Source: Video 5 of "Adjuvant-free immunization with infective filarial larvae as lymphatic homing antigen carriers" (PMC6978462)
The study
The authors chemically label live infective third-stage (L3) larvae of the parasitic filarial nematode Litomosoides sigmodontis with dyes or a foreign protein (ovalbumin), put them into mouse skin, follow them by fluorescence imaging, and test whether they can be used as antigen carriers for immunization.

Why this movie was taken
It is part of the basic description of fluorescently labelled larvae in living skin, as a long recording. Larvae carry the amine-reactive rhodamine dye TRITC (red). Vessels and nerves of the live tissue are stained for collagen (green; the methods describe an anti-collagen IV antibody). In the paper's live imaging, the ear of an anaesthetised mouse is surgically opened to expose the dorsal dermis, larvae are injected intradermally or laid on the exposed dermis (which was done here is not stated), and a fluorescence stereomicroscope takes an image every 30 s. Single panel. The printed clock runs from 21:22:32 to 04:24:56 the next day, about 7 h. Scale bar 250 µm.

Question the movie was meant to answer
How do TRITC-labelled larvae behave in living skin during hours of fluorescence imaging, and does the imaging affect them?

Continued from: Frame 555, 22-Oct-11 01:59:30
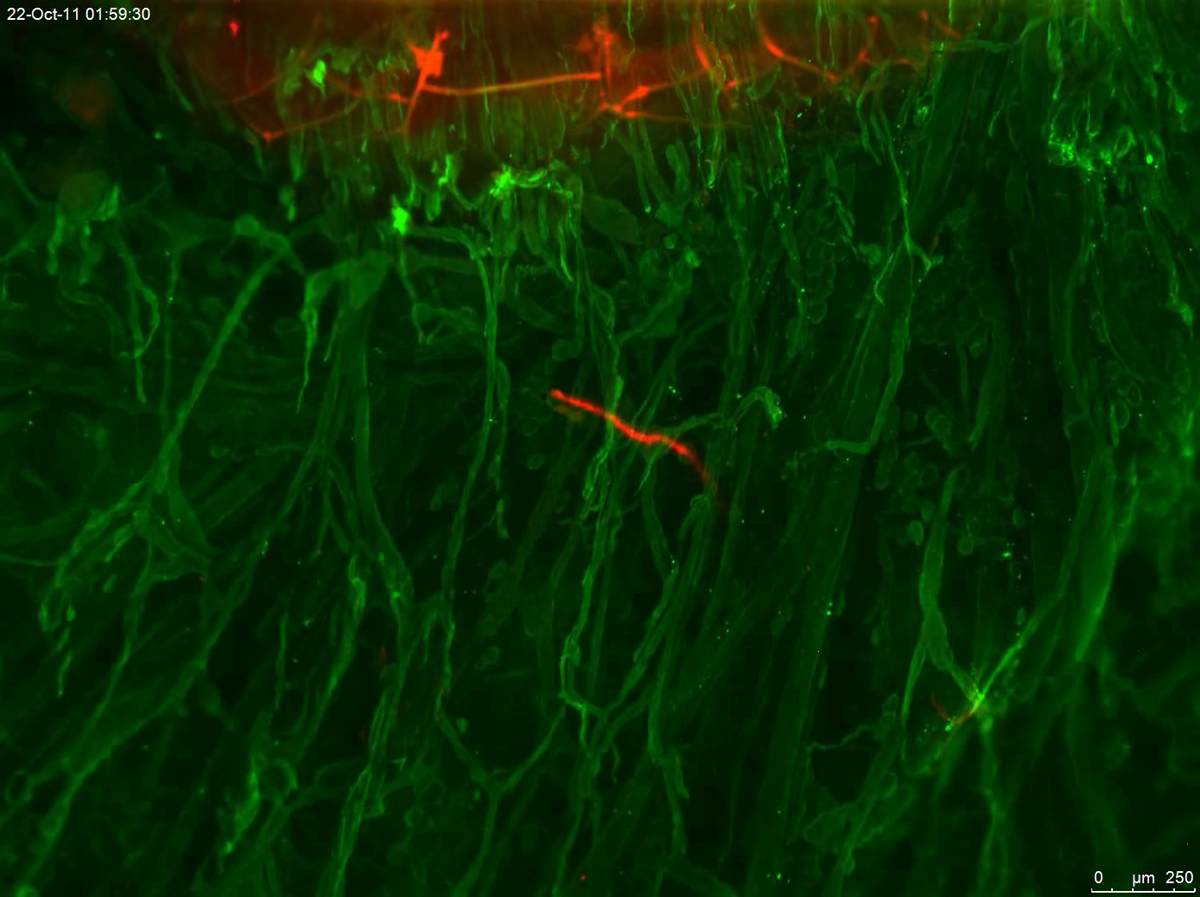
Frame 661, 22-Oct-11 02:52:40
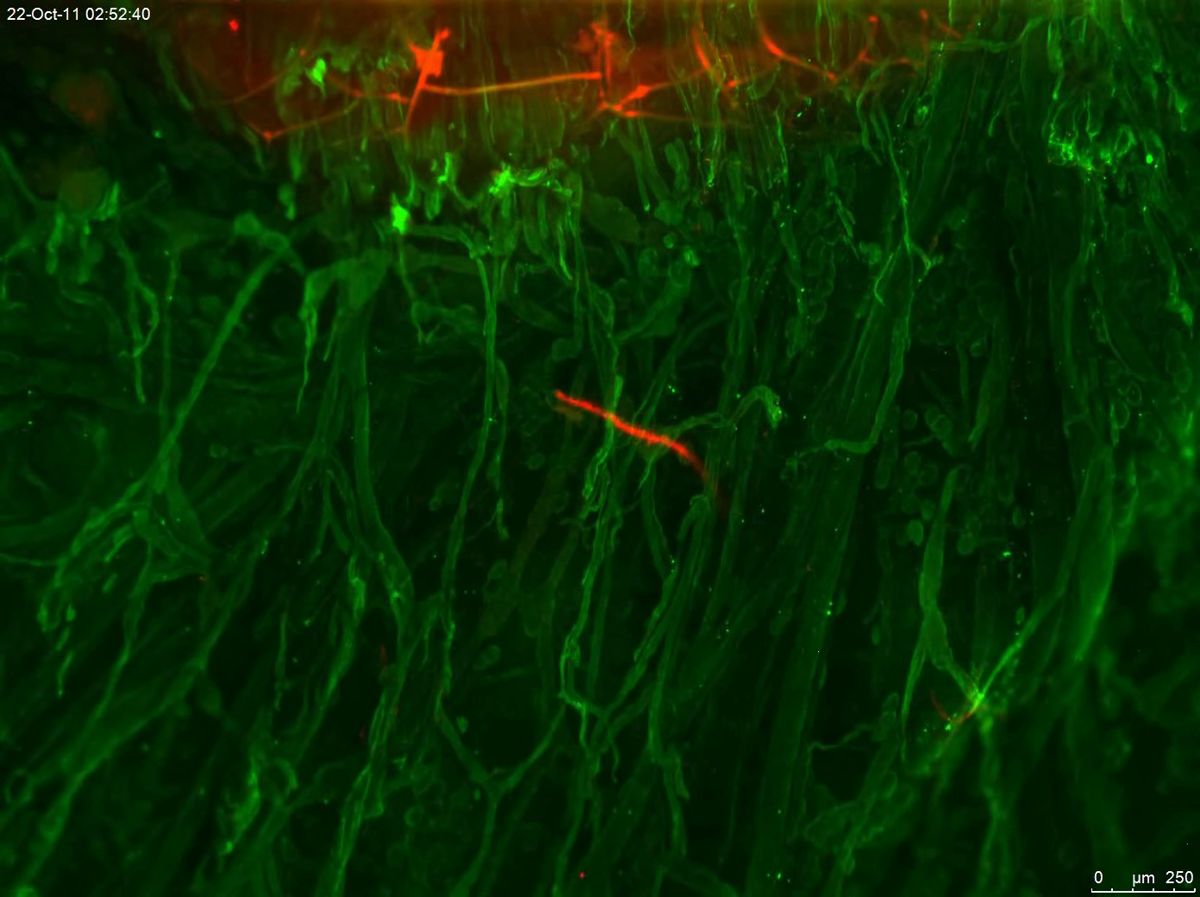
The larva has its quietest spell so far, but it is not paralysed. It folds deeply, about 28 µm, at 02:19–02:20, then stays nearly straight with only small undulations from about 02:21 to 02:42, and bends again at 02:43 and 02:51. Its near end leaves the rounded profile briefly at 02:18, 02:30 and 02:52, by roughly 12–16 µm, and otherwise sits still. The two earlier withdrawals are reversed within about a minute, so the larva is still probing the same stop after about 5.5 h of imaging.

Typical minute-to-minute shape change is now less than a third of its peak around 00:00–00:40, although the vessels show the same small residual motion as before, so the drop belongs to the worm. The one deep fold shows that muscle can still generate a full bend; strong bends have become rarer rather than impossible. Fatigue, light damage, cooling, drying or firmer confinement could account for it.

The larva does not migrate, and its TRITC label persists. The margin structures brighten only slightly and remain fixed.

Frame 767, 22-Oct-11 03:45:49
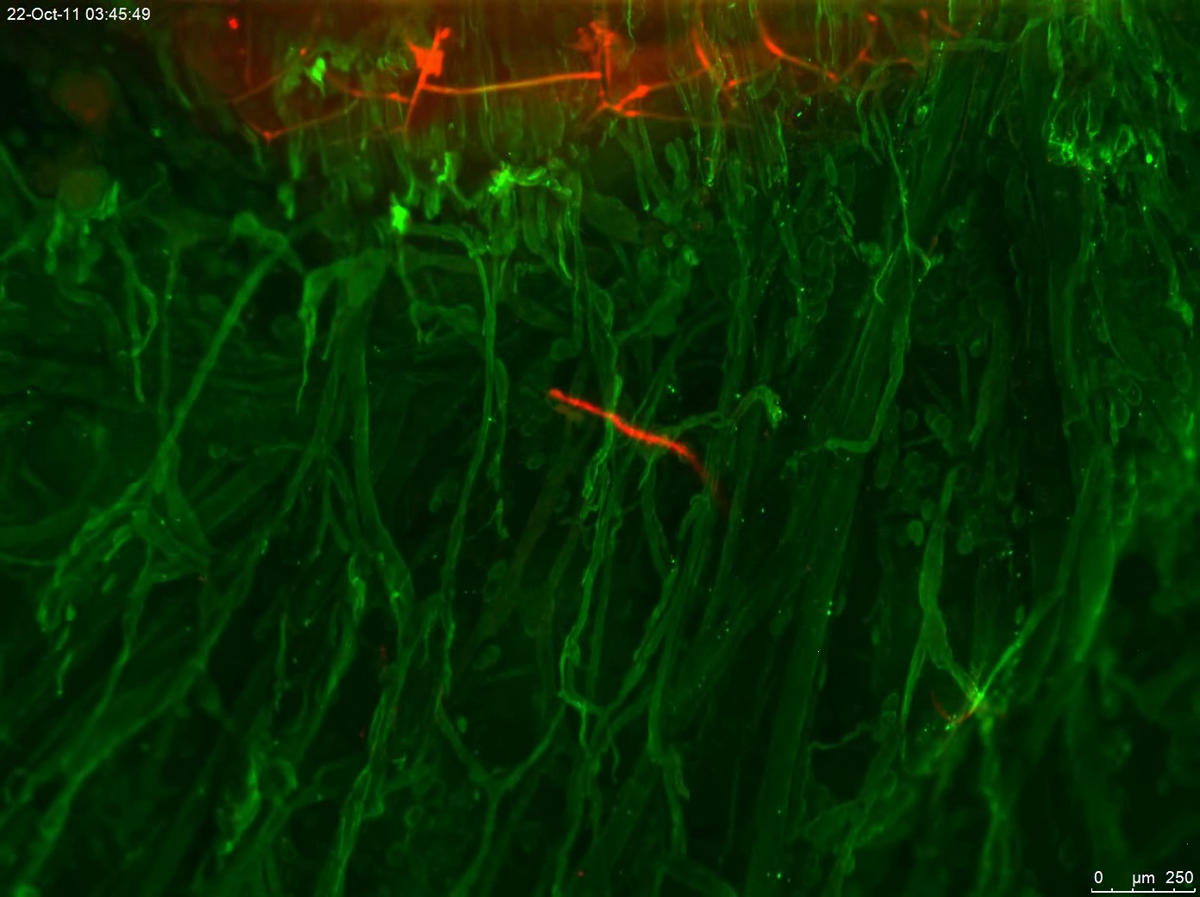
The larva resumes full-length probing strokes after nearly 6 h of imaging, which shows that the preceding lull was not the start of paralysis. It withdraws its near end by about 10 µm at 02:56 and 32 µm at 02:58, leaving the rounded profile, and refills it by 03:00 as the mid-body bends. It pulls out again by about 30 µm at 03:35 and is back a minute later. These withdrawals are as long as those of the first hours.

The mid-body bends at 03:00, 03:07–03:09, 03:16, 03:21 and 03:33–03:34, up to about 26 µm, and is quiet from about 03:37 to 03:45. Nearly all of this occurs with the end held forward, consistent with the body buckling as its deeper part pushes against the stop. Renewed bends and slides while the vessels hold still point to working longitudinal muscle.

Overall movement nevertheless remains low: the typical change in shape per minute is similar to the previous interval. The larva does not migrate, its TRITC label persists, and the margin structures stay fixed.

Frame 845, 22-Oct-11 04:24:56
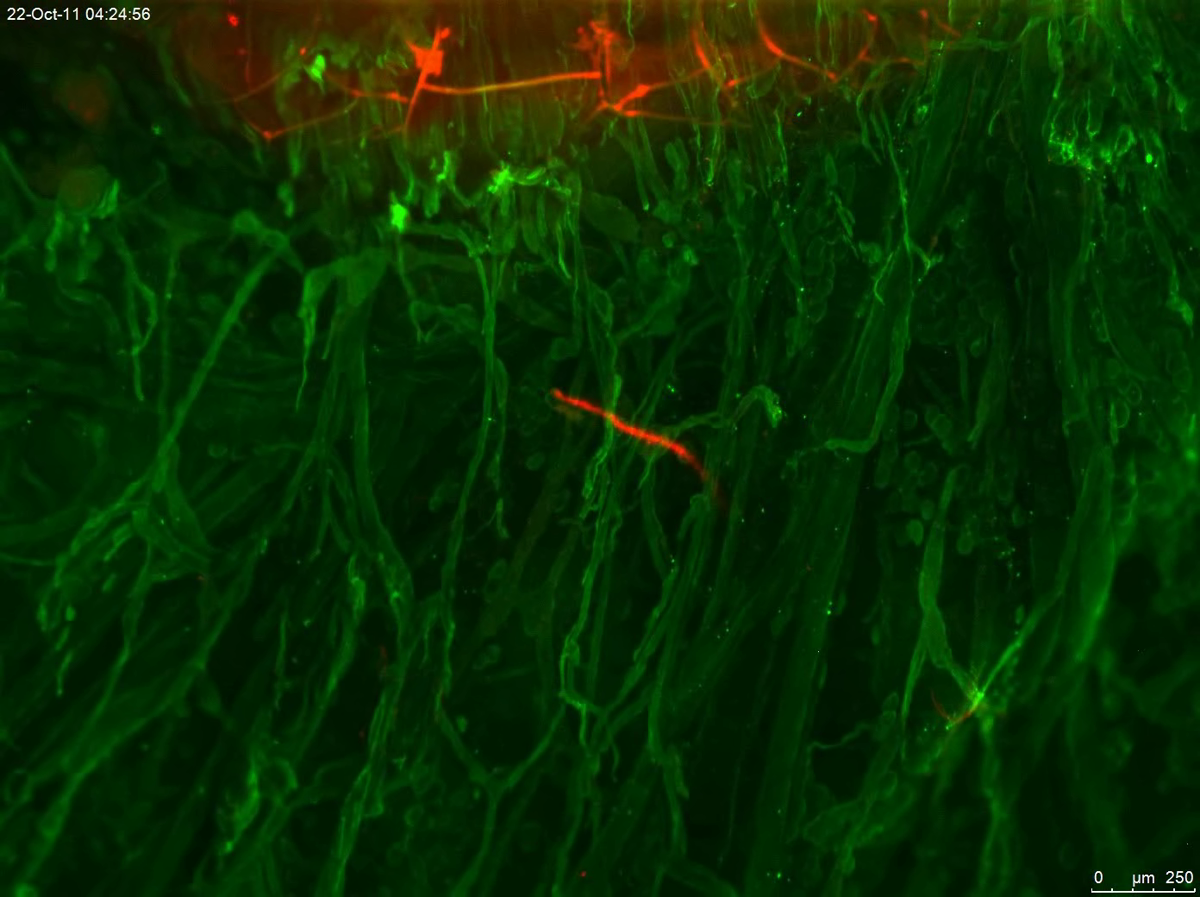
The larva is still probing vigorously at the end of the roughly 7 h recording, so its body-wall muscle probably still works. It draws its near end out of the rounded profile by more than 30 µm at 03:53–03:54 and about 36 µm at 04:05, by 25 µm at 04:07 and by 19 µm at 04:21; each of these is undone within a few minutes, and a smaller withdrawal is under way at 04:24. These slides are as long as any earlier ones. The mid-body also bends about 25 µm at 03:49, 03:56 and 04:10 and again at 04:13 and 04:21, with straighter postures between.

Typical minute-to-minute shape change rises about half above that of the two previous intervals, though it remains below that of the first hours. A partial recovery is easier to reconcile with a quiet spell or changing confinement than with steadily accumulating damage, but does not exclude damage. The TRITC label persists, and the margin structures stay fixed.

The imaging therefore did not stop this larva, but a subtler effect cannot be judged without an unilluminated comparison. Its failure to migrate is likewise unexplained: mechanical trapping, the opened dermis or the illumination could each contribute.

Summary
A filarial L3 moves by contracting longitudinal muscle against its pressurised body and elastic cuticle, and it uses surrounding matrix for grip. Here one TRITC-labelled larva lay across vessels in opened mouse dermis, with its near end in focus and the rest probably deeper. It was active from the first quarter of an hour, bending and straightening within a minute or two, until the end at 04:24. Its near end crept outward by about 35 µm from roughly 21:43 to 23:00 and entered a rounded collagen IV-outlined profile, perhaps a fat cell or a pocket. There it stayed, gaining only about 5 µm more, and was repeatedly withdrawn 10–36 µm, usually for about a minute. Bending was strongest around 00:00–00:41, fell to its lowest around 02:20–02:45, and partly recovered; slides of over 30 µm still occurred at 03:53 and 04:05. The larva crossed the same vessels throughout, so this was probing, not migration. Basement membranes shifted only about 10 µm together over the whole recording, too slowly to explain it.

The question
The movie answers partly. This labelled larva probed in place and kept its TRITC label for about 7 h, and imaging every 30 s did not paralyse it: deep bends and long withdrawals occur in the last half hour. Minute-to-minute shape change did fall by more than two thirds from its peak to about 02:00–03:45, then rose again by about half, so a partial effect of imaging remains open. There is no unilluminated or unlabelled larva for comparison; the paper's FITC movie, whose caption reports death within 15 s, uses another dye and constant light. The authors call these larvae stuck. In related work most L3 injected into ear skin stayed in the injection pocket, and migrating ones spent most of their time probing between bursts of about 107 µm/min (PMC6603047). No such burst is seen here. One larva cannot represent all, and the movie does not test later migration, infectivity or immunity.

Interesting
1. The larva bends mostly while its near end is held in the rounded profile, and is straighter when that end is withdrawn. This could mean the deeper part pushes and the body buckles against a stop. I am confident of the association, not of the cause; at 23:24 it bent while withdrawn. Volumetric imaging of the whole worm, then local loosening of the matrix, would test it.

2. The larva's shape changes decline after about 00:41, and bowing to the opposite side disappears, yet its withdrawals stay long and movement partly recovers. Fatigue, light damage, cooling, drying or tighter confinement are possible. I am confident of the decline, not of its cause. Larvae at different light doses with controlled temperature could separate them.

3. Structures at the tissue margin brighten in the TRITC channel slowly from the start, steeply between about 00:35 and 00:45, then level off as a fixed net of lines meeting at nodes. Dyed or autofluorescent fibres or creases in settling tissue seem likelier than larvae. The larva's deeper part comes into clearer view at about the same time, so a tissue or focus shift may contribute. Transmitted light, spectral imaging, refocusing and skin without labelled larvae would decide.

